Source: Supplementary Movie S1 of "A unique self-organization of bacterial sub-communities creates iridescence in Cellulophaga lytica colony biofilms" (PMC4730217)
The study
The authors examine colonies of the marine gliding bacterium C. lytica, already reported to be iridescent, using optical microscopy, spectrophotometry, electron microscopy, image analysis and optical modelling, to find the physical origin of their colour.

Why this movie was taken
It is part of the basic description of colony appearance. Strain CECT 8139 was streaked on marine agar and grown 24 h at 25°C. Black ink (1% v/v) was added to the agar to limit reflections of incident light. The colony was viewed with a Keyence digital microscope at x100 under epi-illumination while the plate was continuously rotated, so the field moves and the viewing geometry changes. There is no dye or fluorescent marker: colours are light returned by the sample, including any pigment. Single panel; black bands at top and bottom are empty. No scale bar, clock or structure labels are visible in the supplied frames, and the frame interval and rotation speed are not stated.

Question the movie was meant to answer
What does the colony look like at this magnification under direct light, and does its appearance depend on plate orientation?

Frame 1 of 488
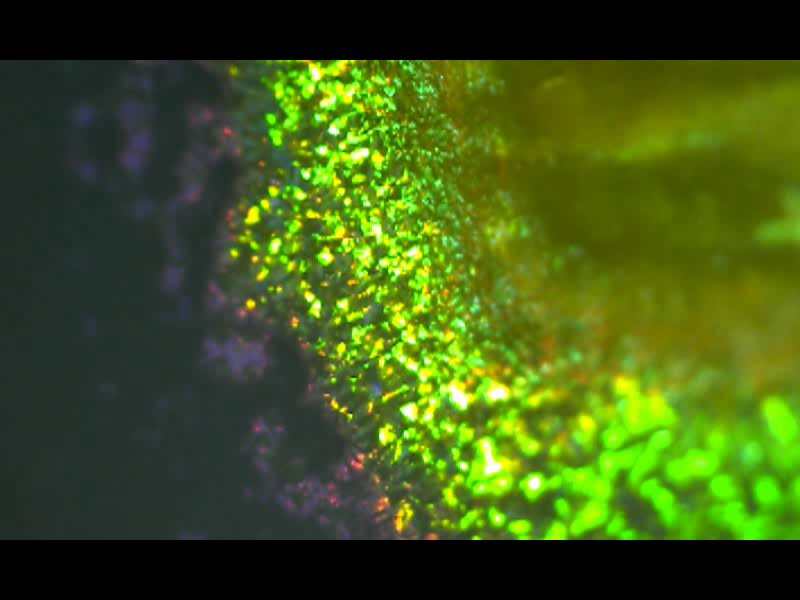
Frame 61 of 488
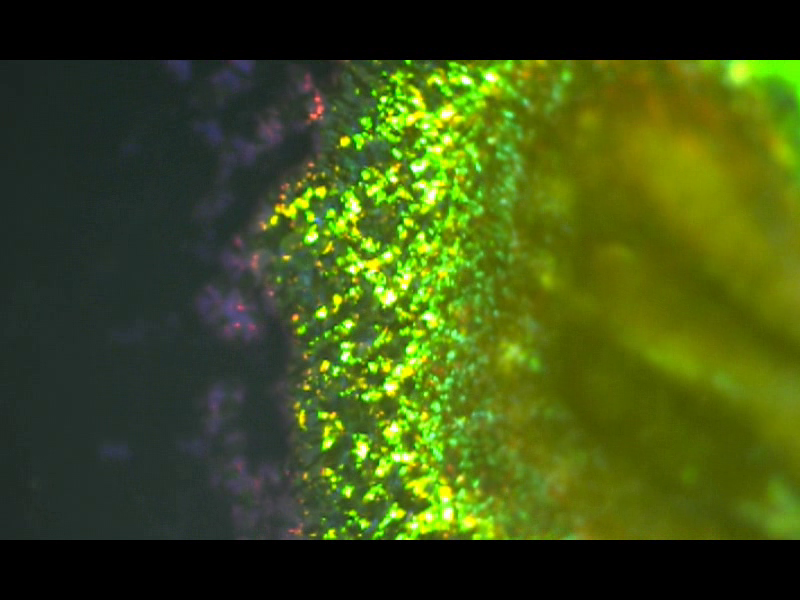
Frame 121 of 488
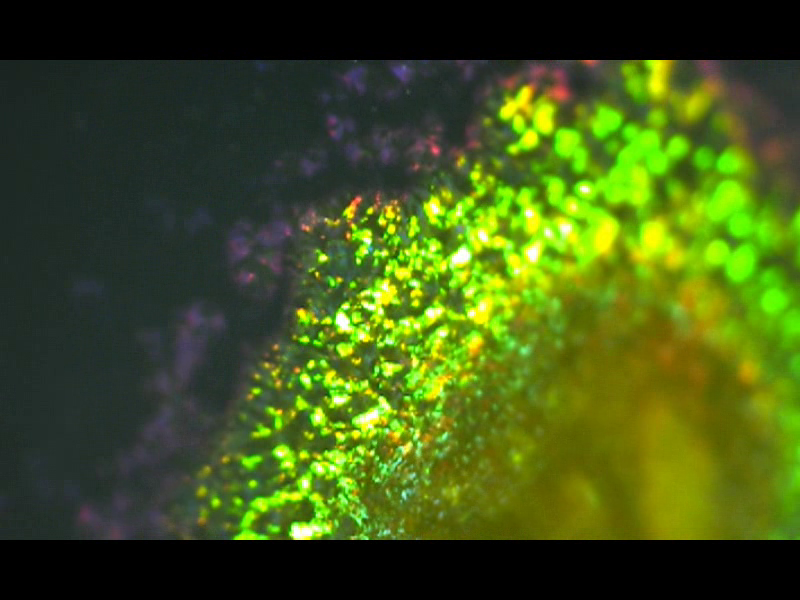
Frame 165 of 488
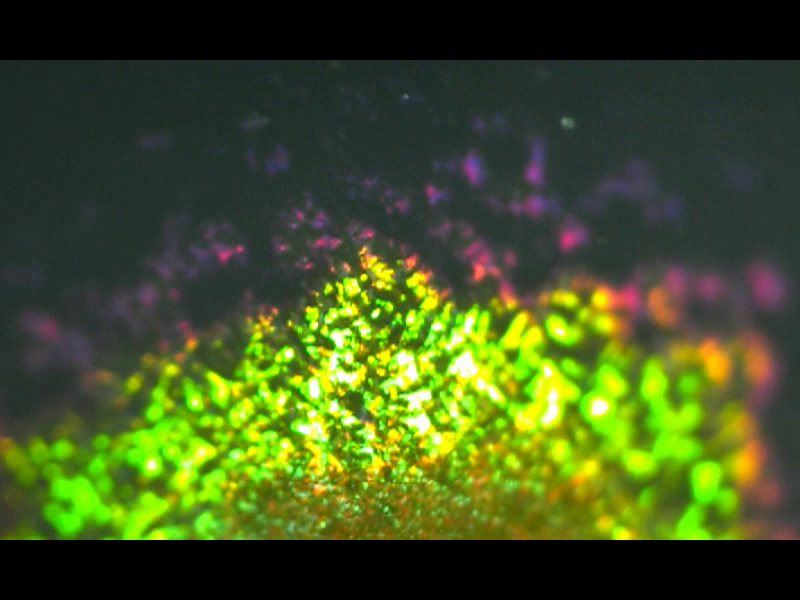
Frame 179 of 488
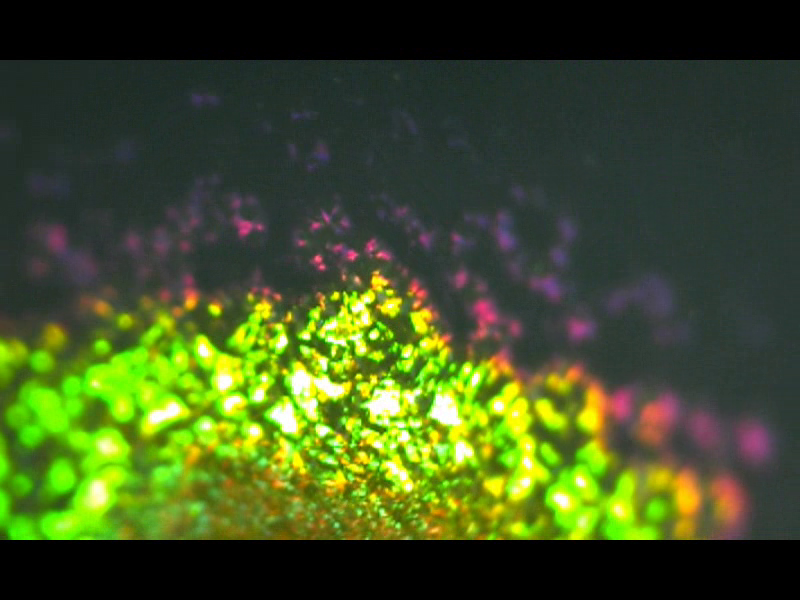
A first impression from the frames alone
Thin outer patches and the inner fringe both shift toward longer wavelengths near half a turn, once per turn. Seen: with the margin facing one way (frames 1, 419) outposts are violet and the inner fringe is blue-green. About half a turn later (frames 231-257) outposts are pink-red, a red-orange hem lines the edge, and the inner fringe is mostly orange-brown specks. All of this reverses. Established: under on-axis light, rods lying flat should look the same after 180 degrees. Inference: a once-per-turn response implies out-of-plane tilt, film slope, or oblique viewing or lighting. If the rim is a raised bead, its outer and inner slopes should shift hue in opposite directions. A shared red shift therefore argues against simple bead topography and suggests either one common tilt of the cell stacks relative to the margin, such as rods all leaning outward, or a purely instrumental angle. The notes discuss the outposts' hue and the fringe's loss of blue, but not this same-sign constraint. Field position and illumination remain confounds.

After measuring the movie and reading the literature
Colony edge reddens once per turn
In one movie of a turning bacterial colony seen through a tilted microscope, thin patches beyond the edge go from violet to pink-red once per turn by sending back more red light, while a fine inner band loses green-blue light, so a single shared colour shift is not shown.

What could not be shown comes first. There is no height map, no spectrum and no second margin. Colour phase does not follow the local edge direction (p = 0.46), and the effect does not repeat in the one other testable rotation movie, S2 (one-fold hue 1-9 degrees in all 10 bins). The cause is therefore untested, and everything below concerns one margin in one turn.

The observation itself holds. With frames registered to the plate, outposts are violet at the start, pink-red near 200 degrees and violet again after a full turn. Their red share is more one-fold than two-fold in 36 of 37 tiles and peaks near 205 degrees in 34 of 37. Amplitude does not depend on distance from the rotation axis, and image position adds nothing to orientation. The hem reddens and the inner fringe loses teal at about the same phase.

A once-per-turn change needs no special arrangement of cells. The view is foreshortened as for a camera about 29 degrees off vertical, and Methods give a 60-degree mount. Any plate-fixed slope would then respond once per turn. That part of the first reader's inference is supported.

The "same-sign" argument is not. In the outposts red triples, blue is nearly flat and green falls; the relative swing is larger in red than blue in 32 of 37 tiles, though red alone peaks near 205 degrees in only 28. In the fringe green falls by 40-55% in 5 of 5 bins while red barely changes. These are different changes that share a hue name. Brightness peaks at 196-227 degrees in 7 of 7 outer bins and 24-66 in 5 of 5 fringe bins; after background normalisation only 5 of 7 outer bins keep this. A dome with slopes of one sign would also give a shared shift, so topography was never excluded.

In Movie S4, moving only the light turns the violet edge red while the body goes orange to green, but other areas go cyan to green, so no simple wavelength rule applies.

Against my reading: red share peaks together in both zones, the fringe is blurred at half a turn, field position is untested there, and a plate wedge survives.

The paper shows the same edge colour change with light angle (Fig. 2a) but, in what I read, not with rotation. Nearest outside work is Flavobacterium IR1 (PMC7276552): tilted domains, a red-shifted edge, no in-plane rotation dependence. What remains new is small: one measured once-per-turn course, most likely film slope at the margin (about 50%).

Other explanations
1. Common outward lean of rods or stacks, about 15%. For: red share peaks together in both zones. Against: red is added outside but green is lost inside, with different brightness phases.
2. Defocus plus yellow pigment in the fringe; about 50% that it contributes strongly there, and it is not exclusive of the others. Against as sole cause: mean G halves while R stays at 0.85-0.98x.
3. Field position or uneven light. Outposts about 5%. Not tested for the far off-axis fringe, where it remains open.
4. Plate wedge or wobble during turning, about 20%. For: fits phase not following the edge normal. Against: does not by itself give different brightness phases inside and outside.
5. Monotone dome: same-sign slopes in both zones, about 15%. It also shows that a shared shift would not exclude topography.

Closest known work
Nearest: PMC7276552 (opened passages), Flavobacterium IR1. Same: 2D hexagonal crystal, surface tilt about +/-10 deg, tilted domains, red-shifted growing edge. Differs: analyses the colony centre and cites no angular dependency on in-plane rotation.
PMC3531331 (opened passages): green Cellulophaga centres with red/blue-violet edges; no azimuth data in passages read.
PMC12376047 (opened passages): C. lytica spectra at two in-plane orientations; rod alignment in coculture, not a once-per-turn edge effect.
PMC10425352 (opened passages): nothing on rotation found.
PMC4730217 Fig. 2a: same edge colour change by light angle.
Left as new: only the measured once-per-turn course at one margin, with red added outside and green lost inside.

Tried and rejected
Field position for the outposts: rejected. Phase locked to the local edge normal: came out against (p 0.46). A single band sliding from violet across the visible to red: not seen, green falls rather than rises in the outposts. Repeat in S2: came out against (one-fold 1-9 deg); its registration is weaker (minimum NCC 0.89, turn ends near 335 deg), and its outermost bin has an 18 deg two-fold term on 40 samples. S4 as a clean wavelength calibration: dropped, because Dataset S2 panels b and g go cyan to green under the same sweep. Opposite brightness phase: kept only as "roughly", since 2 of 7 outer bins leave it after background normalisation. Duplicate or spliced frames: none.

